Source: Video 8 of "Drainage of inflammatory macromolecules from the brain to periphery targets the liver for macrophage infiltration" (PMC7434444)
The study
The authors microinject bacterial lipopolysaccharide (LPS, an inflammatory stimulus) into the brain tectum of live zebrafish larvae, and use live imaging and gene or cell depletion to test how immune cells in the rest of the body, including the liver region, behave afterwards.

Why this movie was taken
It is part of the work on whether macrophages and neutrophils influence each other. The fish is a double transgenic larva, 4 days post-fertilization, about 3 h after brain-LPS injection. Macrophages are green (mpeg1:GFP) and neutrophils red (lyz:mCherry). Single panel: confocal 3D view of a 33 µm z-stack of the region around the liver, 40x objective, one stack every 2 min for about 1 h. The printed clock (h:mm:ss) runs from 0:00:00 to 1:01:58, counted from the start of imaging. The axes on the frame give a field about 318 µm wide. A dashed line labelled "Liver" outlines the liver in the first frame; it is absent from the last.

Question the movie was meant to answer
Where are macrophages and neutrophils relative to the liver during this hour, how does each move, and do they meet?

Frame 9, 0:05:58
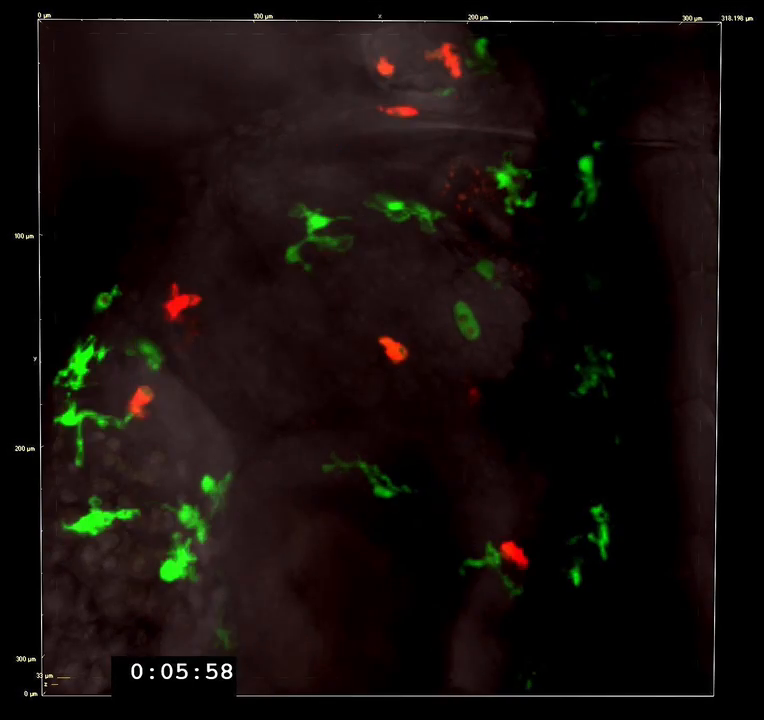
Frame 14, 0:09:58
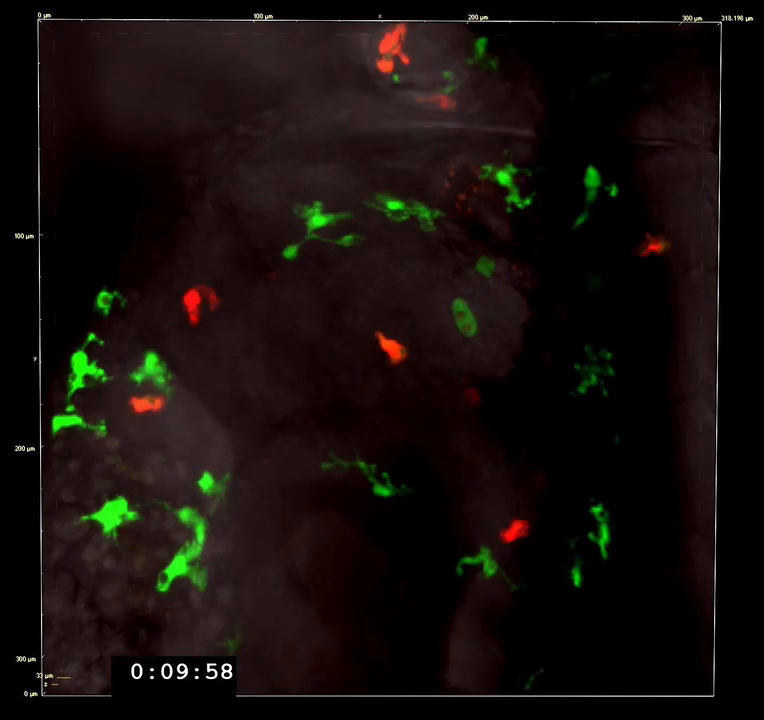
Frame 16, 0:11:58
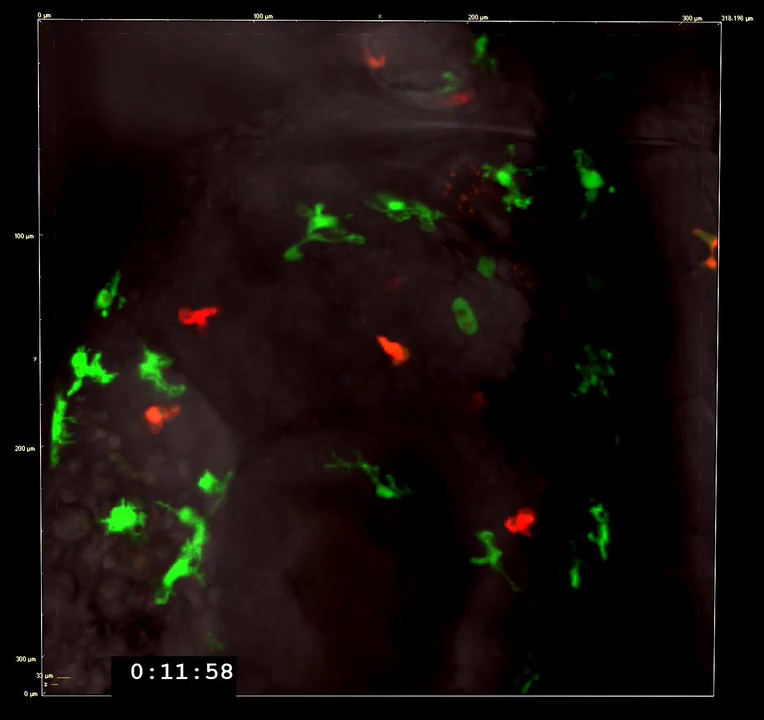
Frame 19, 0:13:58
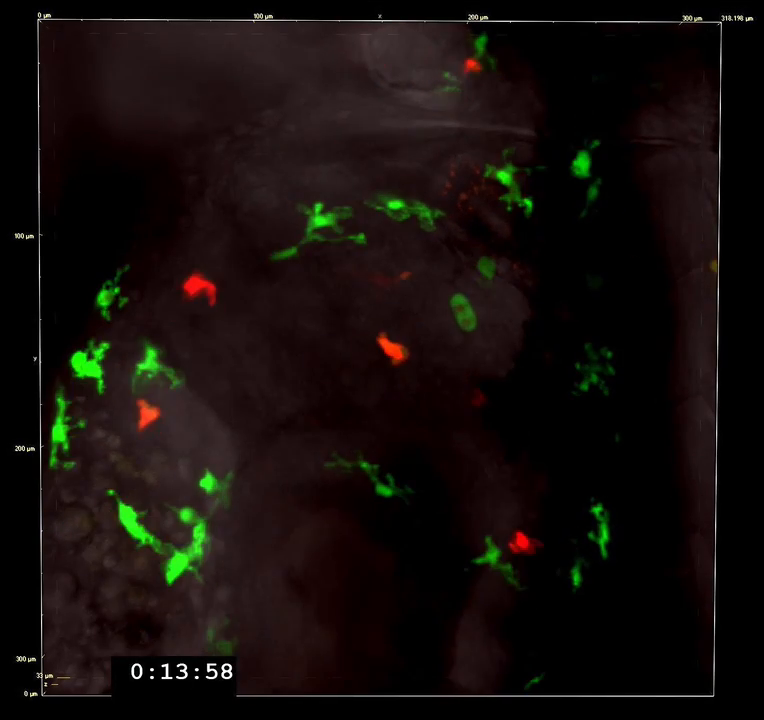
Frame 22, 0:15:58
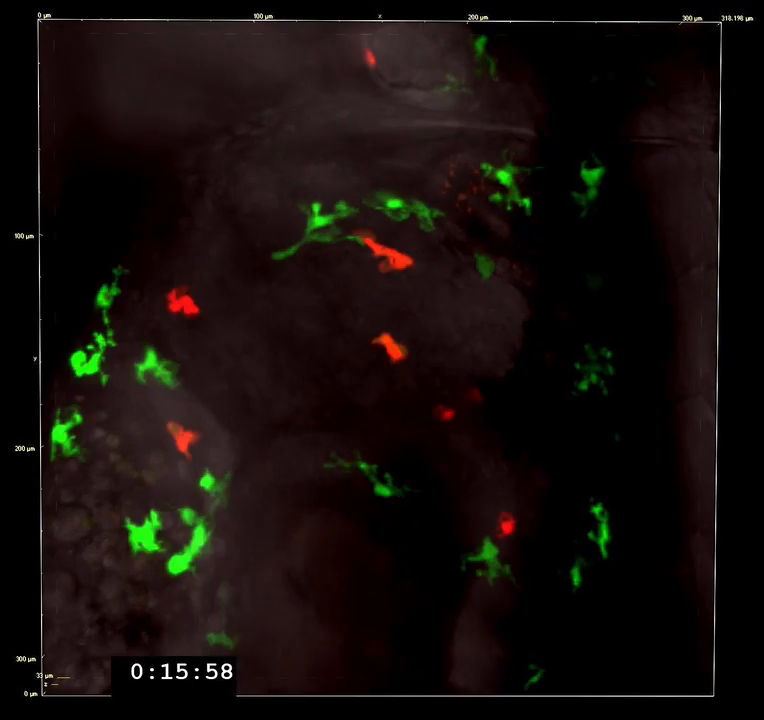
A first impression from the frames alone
One macrophage appears to cross the yolk by about 60 µm and join a macrophage group. The notes treat the yolk-side macrophages mostly as remodelling in place. The close-ups read together suggest one branched macrophage does more. It starts at the outer margin around 0:13:58 and sits progressively farther in at 0:19:58, 0:25:58, 0:29:58 and 0:35:58. It backs up around 0:41:58-0:43:58, then merges with the corner group by 0:49:58-0:55:58. I estimate about 60 µm net over roughly 35-40 min (under 2 µm/min), far slower than the neutrophils but clearly directional. Macrophages are known to migrate slowly in a mesenchymal-like way. A directed crossing that ends at other macrophages suggests a local attractant or a guiding surface. The link between frames is my inference, though its small steps make it safer than most neutrophil tracks here.

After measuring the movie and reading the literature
Macrophages crawl over yolk and gather together
In one fish larva about three hours after brain-LPS injection, one macrophage crawled about 66 µm over the yolk and joined a group at the yolk's edge, as two of the other five nearby macrophages had already done; whether LPS or any signal drew them there is untested.

No control movie of this field, raw depth data or death marker was available, so what drives the movement is untested. The one other movie that shows similar anatomy does not repeat it.

What is seen: a branched macrophage crosses the yolk and joins others. The movie holds 32 distinct time points. The cell sits at the outer margin from the start, sends a process inward at about 4-6 min, pulls back, and then sets off. Between 0:13:58 and 0:51:58 it shifts 66 µm, close to the first reader's 60 µm. Its main leg is fairly straight, 68 µm in 26 min. It meets a round, stationary macrophage at the yolk edge, retreats 20 µm, returns, and lies against the group. Its outline overlaps itself in every successive image until the merge, though weakly near the end. Yolk texture shifts about 1.5 µm. Contact is in projection only.

Of six macrophages on the yolk or margin at the start, three ended 16-29 µm from the group centre and three never came nearer than 67 µm. Two of the three arrived earlier and can no longer be followed singly. A further dim cell is of uncertain origin and not counted.

What it means: the speed is ordinary. Zebrafish macrophages crawl at about 2-2.4 µm/min with or without a wound cue, and the source paper gives 1.1-2.2 µm/min in the liver. In Video 3, an LPS larva at 8 h, yolk-edge macrophages gather, separate again, and one moves outward. I favour crawling with retention at the edge. Against this, walkers simulated from these cells' own steps, even with a sticky edge, brought the same three cells within 30 µm of the corner in only 0.17% of runs. The place and cells were chosen afterwards, so a fair chance is nearer one in ten by rough estimate. A local attractant is therefore a close rival, but half the cells ignored it and this one retreated after contact. A neutrophil ran ahead to the same corner, yet earlier arrivals did not need it.

The paper uses the movie to show neutrophils entering the liver first. Figure 4l shows this yolk region in one still without comment, and Figure 1 supplements 1, 4 and 5 do not track it. The nearest known paper shows yolk-surface macrophages gathering at bacterial foci over days. What remains new is a cell-by-cell view within one hour, in one fish. 3D tracks in LPS and vehicle larvae, with a death marker, would decide.

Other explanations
1. Local attractant from the corner group, such as a damaged cell or settled macrophages (about 35%). FOR: 3 of 6 arrive in sequence, straight main legs (0.80-0.85), the simulation in a check, and compact round GFP bodies at the site, one from frame 1 and a second from about 0:29:58 after B arrived. AGAINST: 3 of 6 do not come; C retreats 20 µm after contact; Video 3 gatherings disperse; no death or damage marker. 
2. Response to a neutrophil (about 10%). FOR: one neutrophil ran the same way, reached a corner round cell at about 0:21:58 and lay beside C's front at 0:27:58; C's early process pointed at it. AGAINST: C kept going after it dimmed at 0:31:58-0:33:58, and A and B gathered without it. 
3. Chance wandering alone (about 8%). FOR: one fish, three cells, place chosen afterwards. AGAINST: 0.0012 for the named trio with a non-sticky edge at 30 µm. 
4. Artefact (about 2%): drift about 1.5 µm, repeated frames handled, outline overlap continuous; weak late overlap and unresolved depth leave a small doubt.

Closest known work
Nearest: PMC10194968 (opened): macrophages already on the zebrafish yolk surface accumulate at bacterial foci in the yolk without recruitment from the body. Same: local gathering of yolk-surface macrophages. Different: live bacteria, 24-72 h. What is left as new is only that such gathering can be seen cell by cell within an hour, without bacteria at the site, in one LPS larva. 
PMC6451432 (opened): yolk sac macrophages leave the yolk for embryo tissue guided by Il34 at about 2 dpf; directed yolk migration, but toward organs and earlier. 
PMC7604347 (opened): heart macrophages 2.1-2.4 µm/min with or without injury, and yolk sac used as a route after heart injury; different stimulus. 
PMC8115330 (opened): AGM macrophages 2.2-2.4 µm/min with changing shapes, directionality 0.27; same mode and speed, no gathering. 
PMC7434444 (opened, source): speeds for liver macrophages, no yolk tracks. 
PMC6271153 (abstract opening only, not opened): LPS into yolk at 3 dpf with macrophage tracking.

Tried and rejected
Tissue drift (a check failed on a library argument; rerun as): about 1.5 µm. Identity swap: rejected by mask overlap up to the merge. Repeated frames: handled by using 32 distinct images. A fourth crossing by the lower-left macrophage: not counted, because the bright cell vanishes at 0:45:58 and a dim one appears about 40 µm away at 0:47:58. A matching inward crossing in Video 3: rejected on closer viewing; the left cell stays near the margin and disappears while another moves outward from (139,364) to (117,365). Late corner area: rejected because green fades everywhere. Proof of attraction by simulation: not accepted, because place and trio were chosen after the fact.

